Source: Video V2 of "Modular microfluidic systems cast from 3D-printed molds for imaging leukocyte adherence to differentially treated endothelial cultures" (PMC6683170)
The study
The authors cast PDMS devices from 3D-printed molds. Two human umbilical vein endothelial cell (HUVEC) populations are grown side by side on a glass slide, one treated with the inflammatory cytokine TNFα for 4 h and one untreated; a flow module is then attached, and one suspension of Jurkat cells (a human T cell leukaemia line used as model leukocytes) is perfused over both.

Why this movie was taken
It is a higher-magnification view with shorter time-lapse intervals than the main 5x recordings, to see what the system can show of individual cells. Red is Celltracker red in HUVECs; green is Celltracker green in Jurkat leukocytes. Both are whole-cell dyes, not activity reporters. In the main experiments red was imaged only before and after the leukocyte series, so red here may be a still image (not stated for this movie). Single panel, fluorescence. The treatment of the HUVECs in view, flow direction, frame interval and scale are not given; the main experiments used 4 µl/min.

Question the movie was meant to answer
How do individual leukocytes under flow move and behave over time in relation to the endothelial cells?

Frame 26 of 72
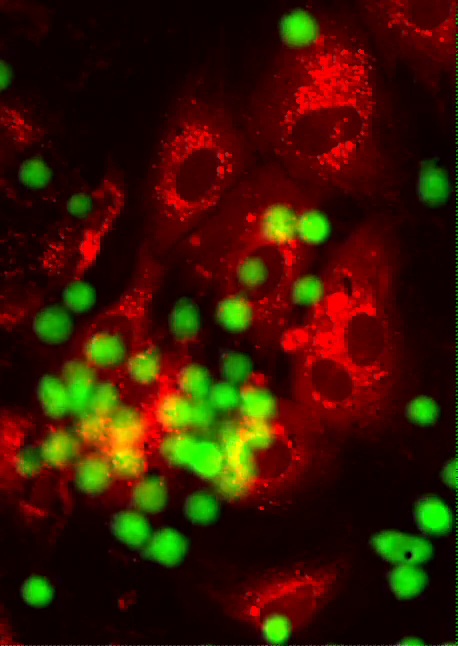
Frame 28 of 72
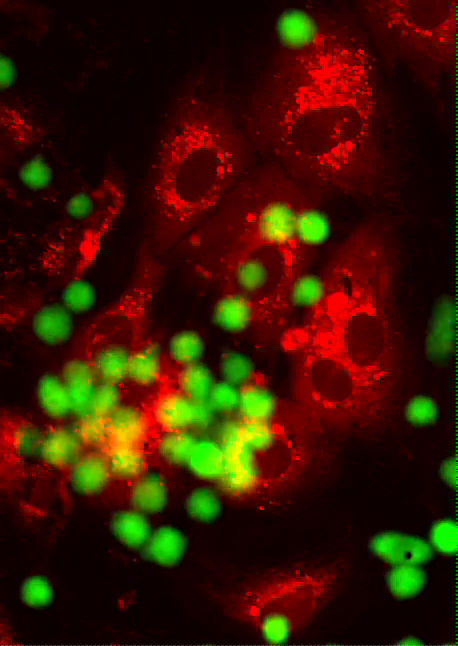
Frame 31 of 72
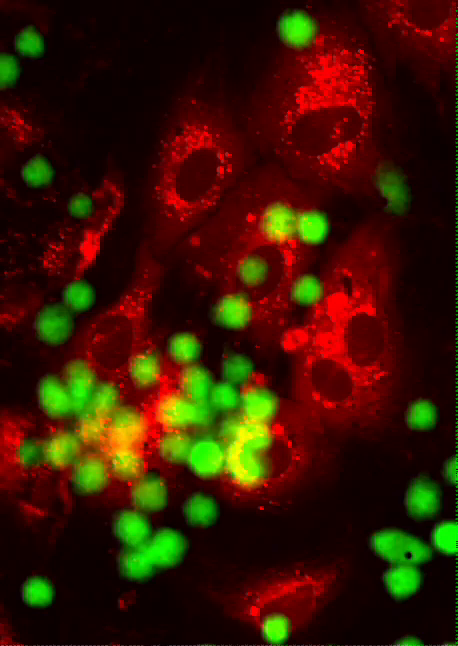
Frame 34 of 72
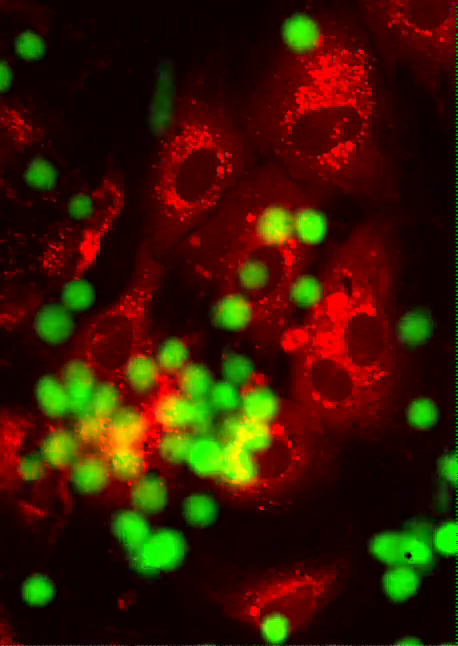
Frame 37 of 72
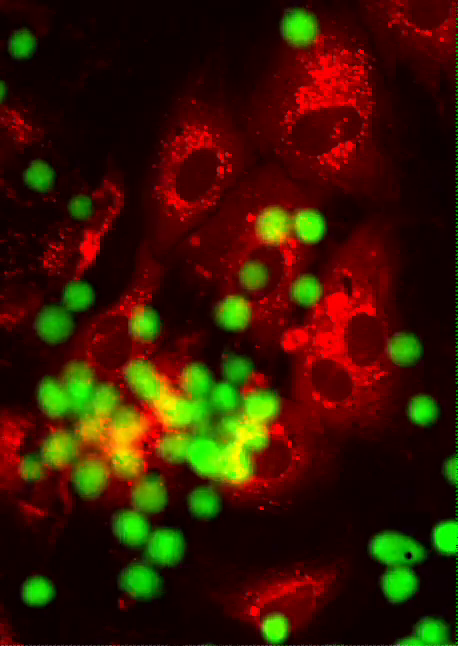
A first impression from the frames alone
Isolated newcomers arrest durably over weakly labelled surface and slip on well-labelled HUVEC bodies. Seen: the longest-held arrivals settle where HUVEC dye is faint. These are the very bright cell beside the tapered pair (about 28-72), two cells in the upstream corner (about 31-72 and 59-72), the cell in the cluster below the crowd (about 30-72), and the creeping cell that stops beyond the HUVEC margin (about 65-72). Arrivals that brake over or beside labelled HUVECs at the crowd's upstream margin mostly slip into or over the crowd (by 22-23, 35-37 and 46). Known: Jurkats carry beta1 integrins that bind fibronectin as well as VCAM-1. Inference: exposed matrix or thin HUVEC margins may hold Jurkats better than cell bodies, so counts per field could overstate endothelial adhesion. The sample is small, and weak label does not prove absence of HUVEC.

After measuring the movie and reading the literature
Dim surface does not hold leukocytes better
Five newly arrived T cells did settle on dimly labelled surface, but four of the five landed next to cells already stuck there, other newcomers left equally dim surface, and in one companion movie the endothelium-free strip held T cells no better than the endothelium did.

First, what cannot be tested: without a membrane or junction stain, nobody can say from this movie whether dim surface is bare slide or thin endothelium, and without blocking no cause can be assigned.

The first reader proposed that T cells arriving alone arrest for long on weakly labelled surface and slip on endothelial bodies. The stays are real: 5 of 5 named newcomers end on dim surface, the longest from frame 26 to 72, just under 4 minutes at 5 s intervals. Because 56.5% of the area outside the crowd is dim, 5 of 5 has p=0.058, suggestive but not decisive.

The contrast fails. Four of the 5 newcomers were not isolated: they landed 28-44 px from an adherent cell, against 25-32% of random spots within 44 px. That cut-off was chosen after seeing the cells, and one newcomer landed beside another, so the excess is only a lead. The fifth landed alone, crept along a labelled margin and slowed beyond it, which favours the first reader. Two other newcomers slowed on dim surface and left. Residents clear of the crowd held 11 of 11 on dim and 7 of 7 on labelled surface. The slips happened at a packed crowd, two after crossing or braking over a dark gutter, and a later arrival stayed at the same margin.

The companion 5x movie has an endothelium-free strip between control and TNFα monolayers. Of cells seen early, 30-32 of 40-43 in the strip were still within 8 px at the end, versus 113-119 of 123-129 on bodies (p=0.005-0.010). But this comes mainly from the control side, is weak against TNFα bodies (p=0.04-0.11) and monolayer dim pixels (p=0.10-0.12), and vanishes with a 2 px criterion. It is one experiment. The safe statement is that the strip holds no better. On TNFα monolayers cells lay on dim pixels less than chance (p=0.02, one-sided), while linked tracks there slightly favoured dim (0.79 versus 0.74).

The paper weakens the premise: Fig. S4 uses this field to show low dye at thin margins, with some black patches remaining. Counting used regions inside the monolayers, and attachment is highest near the midline in Fig. S7. Jurkats do sit in the strip at near-control density overall, but less in its centre, so a background caution remains open.

I conclude the pattern is best read as few cells, abundant dim area, neighbours and crowding (about 60%). The nearest opened work, besides the source paper, is Jurkat adhesion to fibronectin over bare glass. Little is left as new.

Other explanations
1) Exposed matrix or thin margins hold Jurkats better than bodies (first reader), about 12%. For: 5 of 5 stays dim; the creeper slows off the label; V1 linked tracks on the TNFα side kept 0.79 on dim versus 0.74 on bodies. Against: in V1, cells seen early and still within 8 px at the end were 32/43, 30/41 and 30/40 in the strip versus 119/129, 118/129 and 113/123 on bodies (three thresholds, p=0.005-0.010; one experiment). This is driven by the control side (51/53, 51/53, 48/49; p=0.002); against TNFα bodies p=0.04-0.11, against monolayer dim pixels p=0.10-0.12, and by a 2 px criterion none differ (p=0.07-0.85). So 'no better' is safe, 'worse' is not. 
2) Jurkats bind the strip about as densely as control endothelium, so gaps inside counted regions may add background, about 50%. For: 2.5-2.8 versus 2.9-3.2 (control) and 3.6-3.8 (TNFα) per 10^4 px. Against: the strip centre is 1.6-1.85, though Fig. S7c shows leukocytes most abundant near the midline, so equal delivery cannot be assumed. Compatible with the best explanation. 
3) A true dim preference for landing, not holding, about 15%. For: 5 of 5 and 15 of 21. Against: in V1 control cells lie on dim pixels as chance (0.35 versus 0.32) and TNFα cells below chance (0.31 versus 0.40, one-sided p=0.02).

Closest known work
Nearest opened: PMC6683170, same movie; gives the low-dye-margin caution and one deceleration trace; does not compare on and off label. 
PMC4964354 (passages opened): Jurkats adhere more strongly to fibronectin-coated than bare glass in single-cell force spectroscopy; same cell line and proposed ligand, but no flow and no endothelium side by side. 
PMC3220016 (passages opened): activated neutrophils adhere more to injured HUVEC where exposed matrix is covered by platelets, under flow; platelet-dependent and another leukocyte. 
Not opened (search results only): PMC3281875, flow disturbance around adherent leukocytes and tumour cells; PMC8437435, junctional protrusions as transmigration sites. 
Left as new: only the count of landings beside neighbours in this field.

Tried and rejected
Automatic tracks: identities swap in the crowd and blurred fast cells are missed, so arrivals were read by eye. The detector also lost the creeper in the neighbour check, so its contact is by eye. Step size against red: dominated by stationary cells, favours dim if anything. V1 linked-track retention (strip 0.56; control body 0.86, dim 0.68; TNFα body 0.74, dim 0.79) can suffer from link breaks, so it was replaced by a link-free test; strip below body survives at 8 px only and not at 2 px. My earlier wording that the strip holds 'less firmly' was therefore narrowed to 'no better'. Random-landing control run late: supports neighbour landings but post hoc. The V1 dim threshold comes from the strip and cannot separate thin margin from bare slide. V3 has no cells.

